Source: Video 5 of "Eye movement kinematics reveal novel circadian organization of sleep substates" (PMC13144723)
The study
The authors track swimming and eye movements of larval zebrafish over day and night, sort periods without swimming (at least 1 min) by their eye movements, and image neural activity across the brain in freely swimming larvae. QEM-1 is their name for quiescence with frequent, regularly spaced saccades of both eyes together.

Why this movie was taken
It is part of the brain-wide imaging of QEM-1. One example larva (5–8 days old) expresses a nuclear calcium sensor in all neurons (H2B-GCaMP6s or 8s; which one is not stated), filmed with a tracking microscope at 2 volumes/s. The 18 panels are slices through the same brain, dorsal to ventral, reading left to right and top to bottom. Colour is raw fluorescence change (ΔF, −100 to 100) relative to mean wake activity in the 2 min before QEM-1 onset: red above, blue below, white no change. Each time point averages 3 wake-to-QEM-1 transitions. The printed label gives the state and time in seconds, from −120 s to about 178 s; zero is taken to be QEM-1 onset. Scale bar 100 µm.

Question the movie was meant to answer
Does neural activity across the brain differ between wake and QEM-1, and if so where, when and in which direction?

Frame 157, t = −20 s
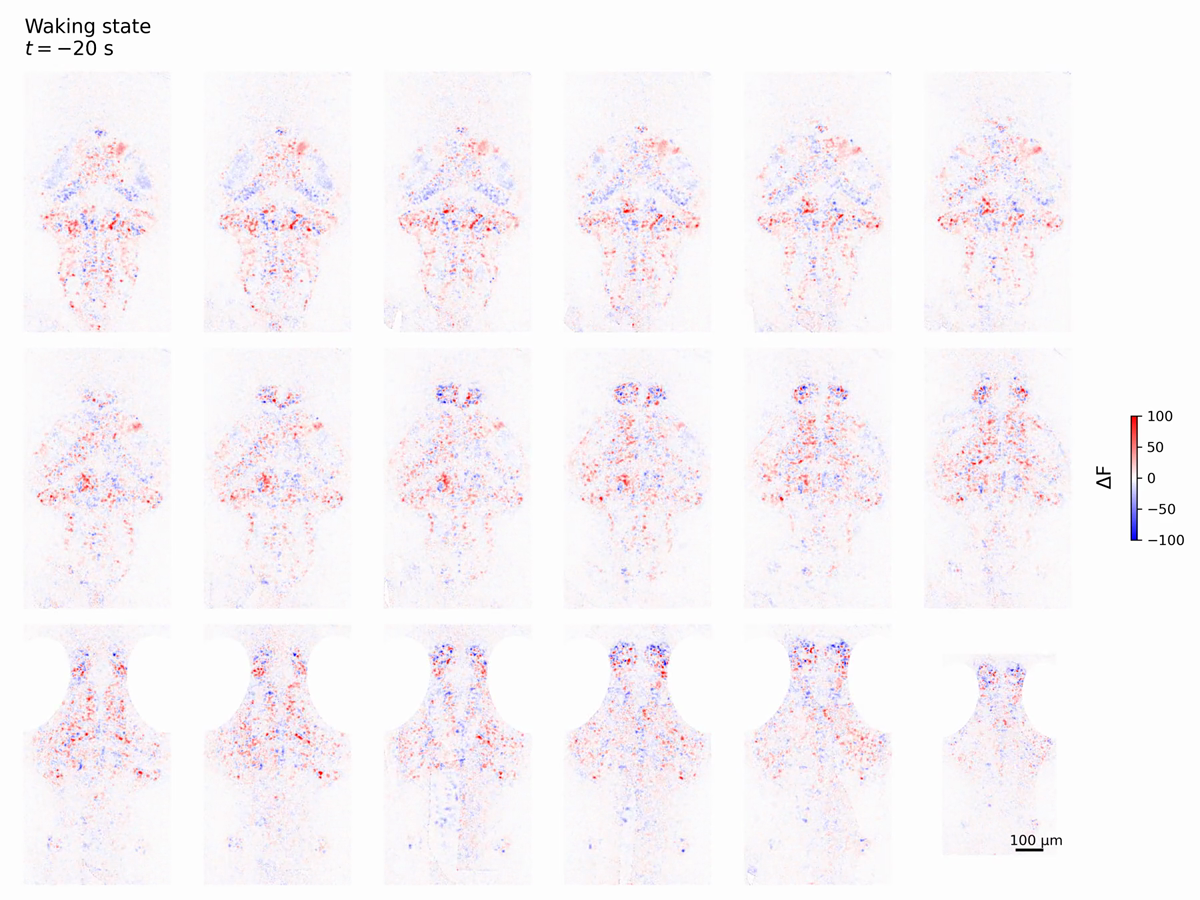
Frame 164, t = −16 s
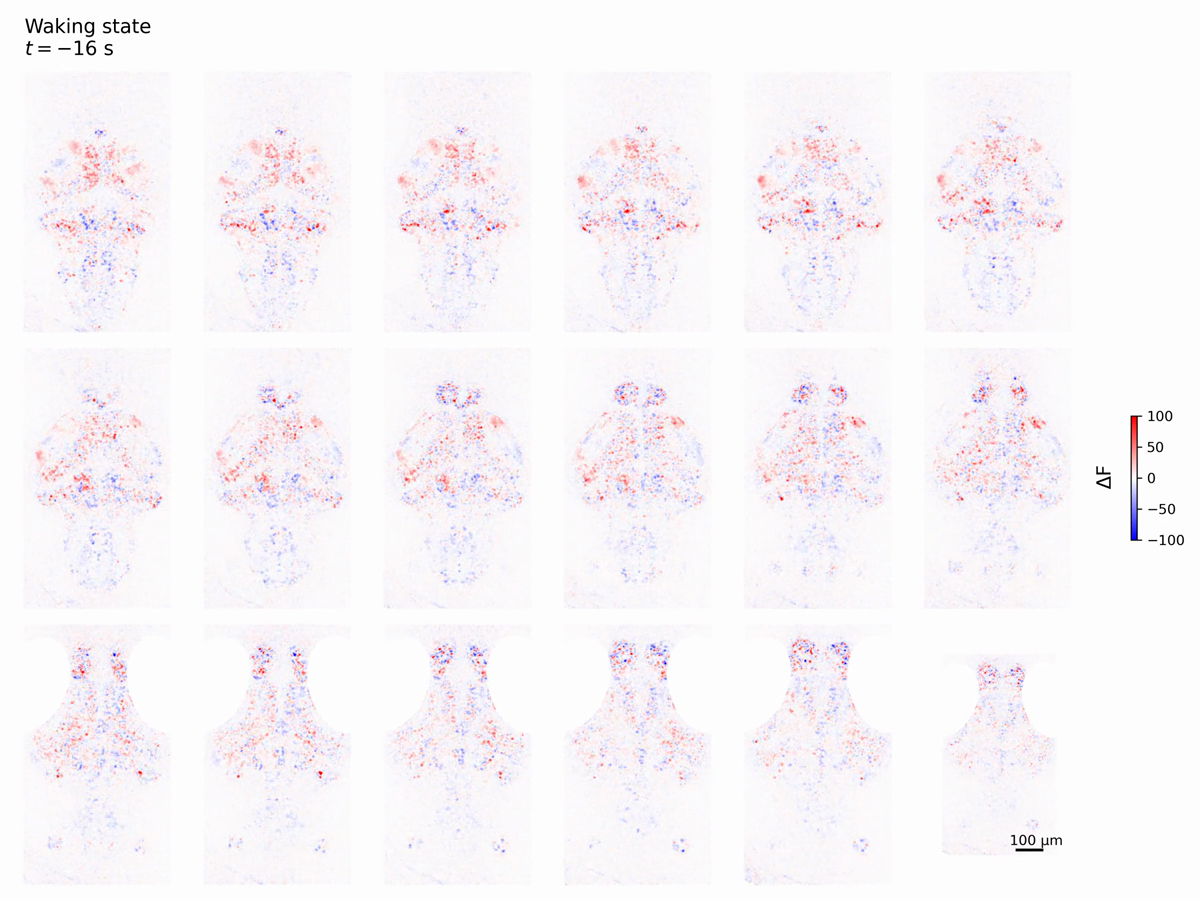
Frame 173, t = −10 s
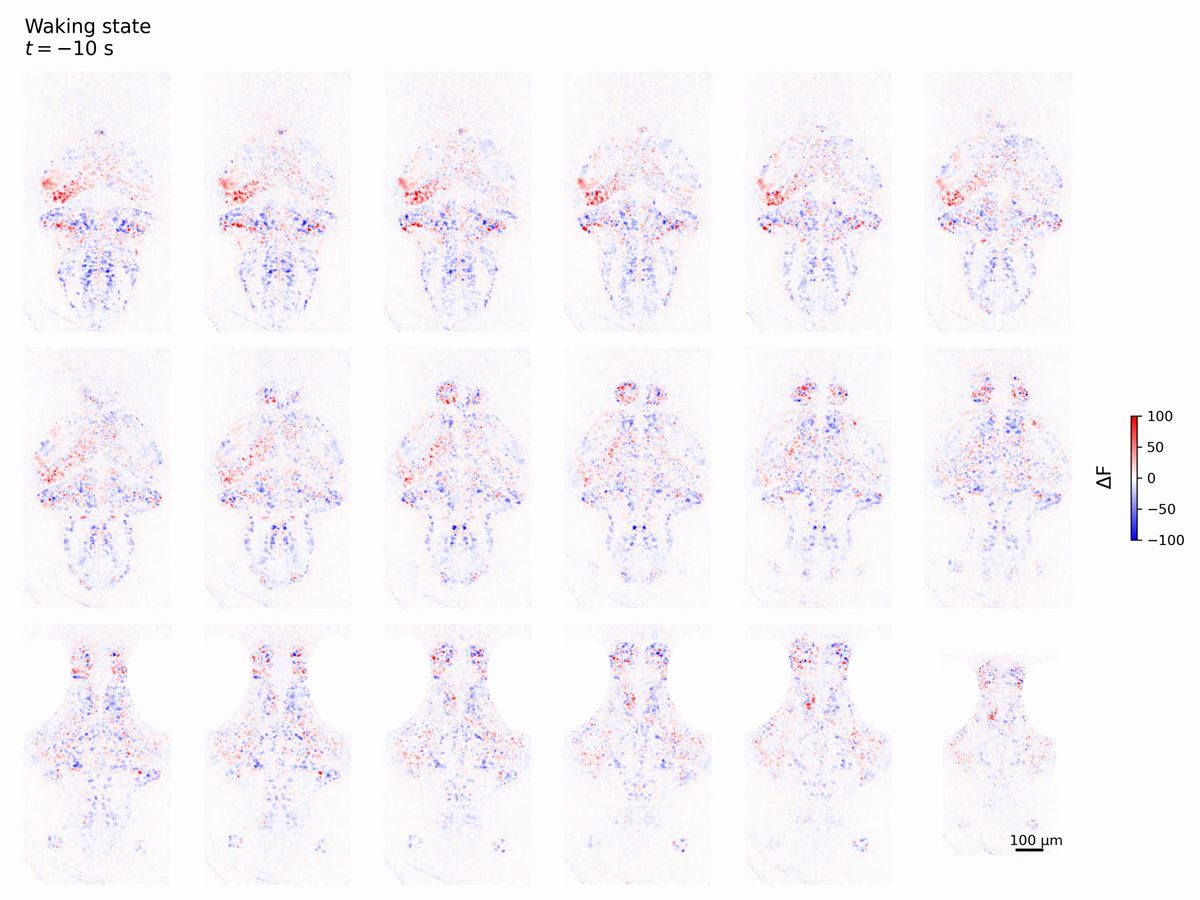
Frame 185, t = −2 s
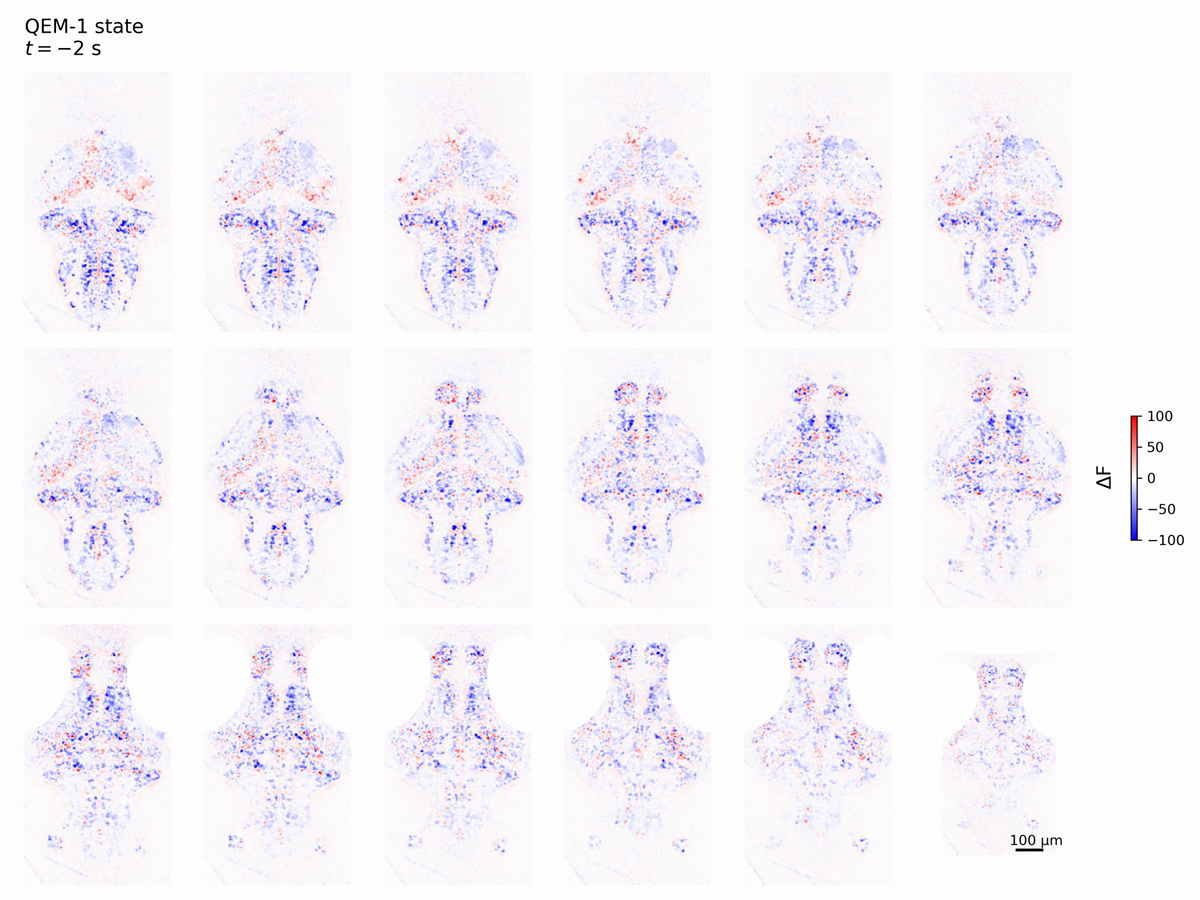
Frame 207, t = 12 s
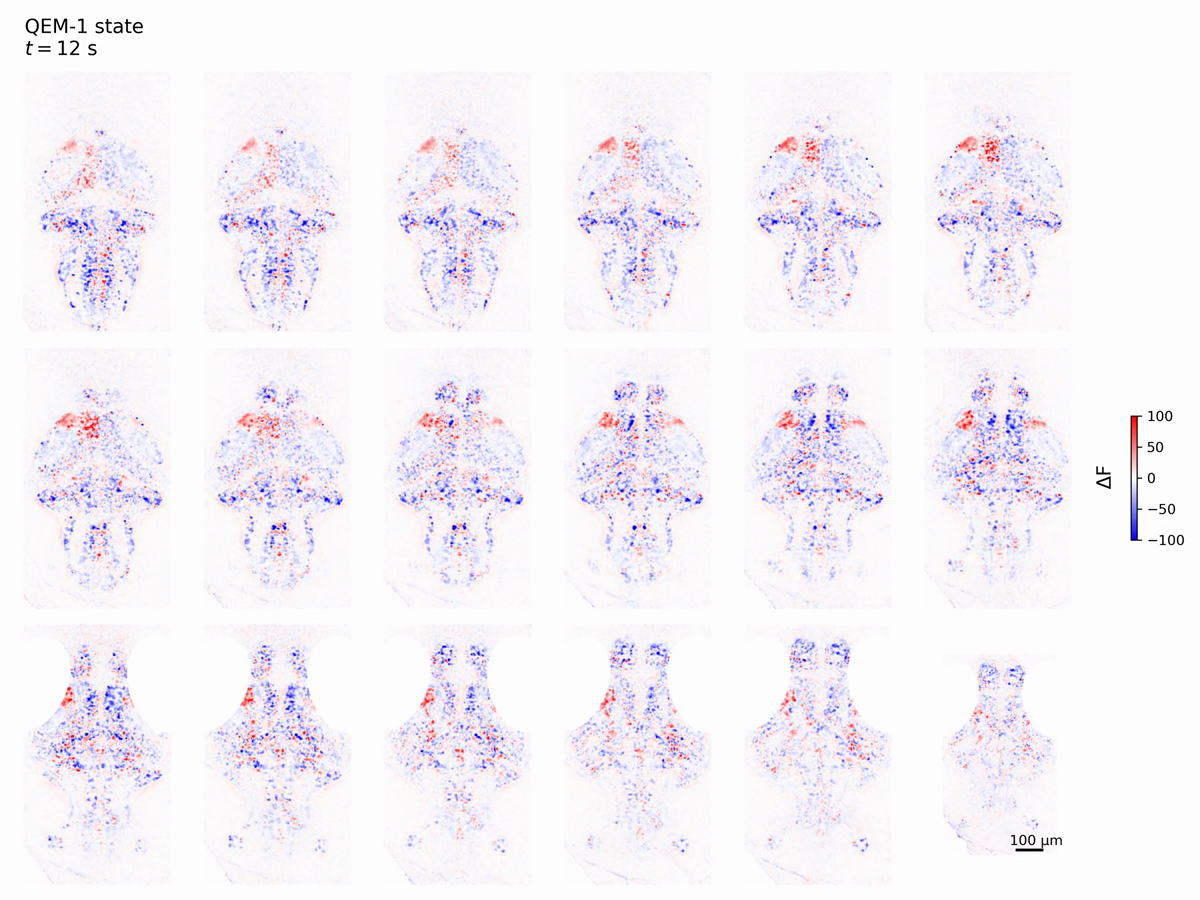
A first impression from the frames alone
Deep midline brainstem cells run opposite to the swim-related brain and begin rising before onset. Seen: these cells are lowest during the wake burst near −24 s, cross their waking average near −8 s, plateau by about 6–8 s, stay high to 178 s and dip slightly during the partial motor recovery near 100 s. They were also above average in the gap between bursts near −80 s. Inference: they may suppress swimming or be inhibited by it. Raphe or interpeduncular neurons are candidates. Rising in ordinary gaps between bursts suggests they follow absence of swimming and are not exclusive to QEM-1.

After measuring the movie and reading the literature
Deep brainstem cells brighten when motor areas quiet
In one fish, a small midline group of deep brainstem cells, probably the dorsal raphe that the paper itself highlights, dims when swim-related brain areas are active and brightens about 5 to 8 seconds after those areas begin to quiet before sleep, so it follows and does not lead them.

What cannot be tested comes first. The movie is one fish, three averaged transitions, without a swim trace, a cell label or a manipulation. Whether the cells suppress swimming or are suppressed by it stays open.

As a larval zebrafish enters QEM-1 most of its brain dims. A small midline group in ventral slices does the reverse. All 8 measured blobs, perhaps 4 independent cells, run opposite to motor-like hindbrain in wake, are above average near −84 s and dip during the partial motor recovery near 100 s. The group minimum falls within 2 s of the motor maximum in 3 of 3 wake bursts. It crosses its waking mean between −10 and −8 s, reaches about 35 by 8 s, peaks at 45 near 50 s and ends near 33. Processing halo exists but is at least five times smaller, and the immediate surround falls.

The reader's timing needs care. The rise begins before printed zero, but after motor areas start to quiet. Half-way points are −13 to −11 s for motor-like areas and −5 s for the midline. Of 57 dimming ventral blobs 41 are half-way by −8 s, of 8 midline blobs none. So these cells follow; a slow sensor and averaging prevent a firm exclusion of a causal role.

The reader's claim that the cells rise in ordinary gaps is only partly right. Of 4 wake gaps one shows a strong rise and one a small rise; two show none, at similar motor-like levels. In wake bursts the lag is nearly zero, unlike at onset. Absence of swimming alone therefore does not explain the signal. A sleep-state component is likely, in line with the paper's model, which includes speed. The cells are not exclusive to QEM-1 in this fish.

The source paper largely answers what they are. Fig. 5 maps QEM-1-positive cells of 11 fish to the dorsal raphe at this midline site, jumping at state start and decaying; Supplementary Fig. 13a shows the same shape in cluster means. Matching our blobs to raphe is by position only. The nearest outside paper, PMC13384494, reports raised dorsal raphe activity in quiescence related to speed in freely swimming larvae, and PMC13376501 reports tail-bout inhibition in many raphe cells.

What is left as new is small: the seconds-scale order at QEM-1 onset. An earlier rise of lateral cells is only a tendency, 3.7 s on average with wide scatter. No other movie carries calcium signal. The finding is real but ordinary.

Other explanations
1. The midline cells start the transition. Against: 0 of 8 midline blobs reach half by −8 s against 41 of 57 dimming ventral blobs. Slow nuclear sensor and averaging forbid exclusion. About 7%.
2. Image-processing rebound or ventricular halo. For: midline halo correlates +0.76 with the group in wake and also rises. Against: at least 5 times smaller, cell-sized spots. About 3% as the main cause; may add a few units.
3. Interpeduncular or other midline neurons instead of raphe. No label here; the paper names raphe by atlas, and no interpeduncular mention was returned. About 8%.
4. Motion or tilt: roll rises in QEM-1. No registration test was run on the panels. Against: neighbouring pixels move oppositely and left and right blobs agree. About 2%.
Strict QEM-1 exclusivity is not a separate cause: 8 of 8 blobs also move in wake, in this fish.

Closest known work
PMC13384494 (opened) is nearest outside the source: freely swimming larvae with H2B-jGCaMP8s show dorsal raphe activity raised in spontaneous quiescence and related to speed (5 fish); it cites Marques 2020 for the same and Kawashima 2025 for swim commands recruiting inhibition onto these cells (neither opened). Differs: no eye-movement substates, no onset timing in passages read. PMC13144723 (source, opened): same site and direction in 11 fish. PMC13376501 (opened): in head-fixed juveniles 38% of tph2 raphe neurons are inhibited by tail bouts, 26% excited. PMC7748413 (opened): raphe promotes sleep. PMC4751628 (opened): light inhibits rostral raphe. Left as new: only the order of seconds at QEM-1 onset, in one fish.

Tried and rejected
Circular-shift null on wake antiphase: no shift matched, but there are only 3 wake bursts. Specificity: about half of 132 red blobs brain-wide also have wake correlation below −0.5 with ventral hindbrain, so antiphase is not special to this group. My earlier figure of an 8 s lateral lead used half of the whole QEM-1 mean from zero; measured from the trough it is 3.7 s with wide scatter, so it is withdrawn. My earlier claim that lateral cells ignore the −84 s gap is also narrowed: 6 of 14, 3 of 11 and 4 of 8 lateral blobs are above average there, against 8 of 8 midline. Searches for interpeduncular quiescence cells and for sleep-onset predictors found nothing closer.

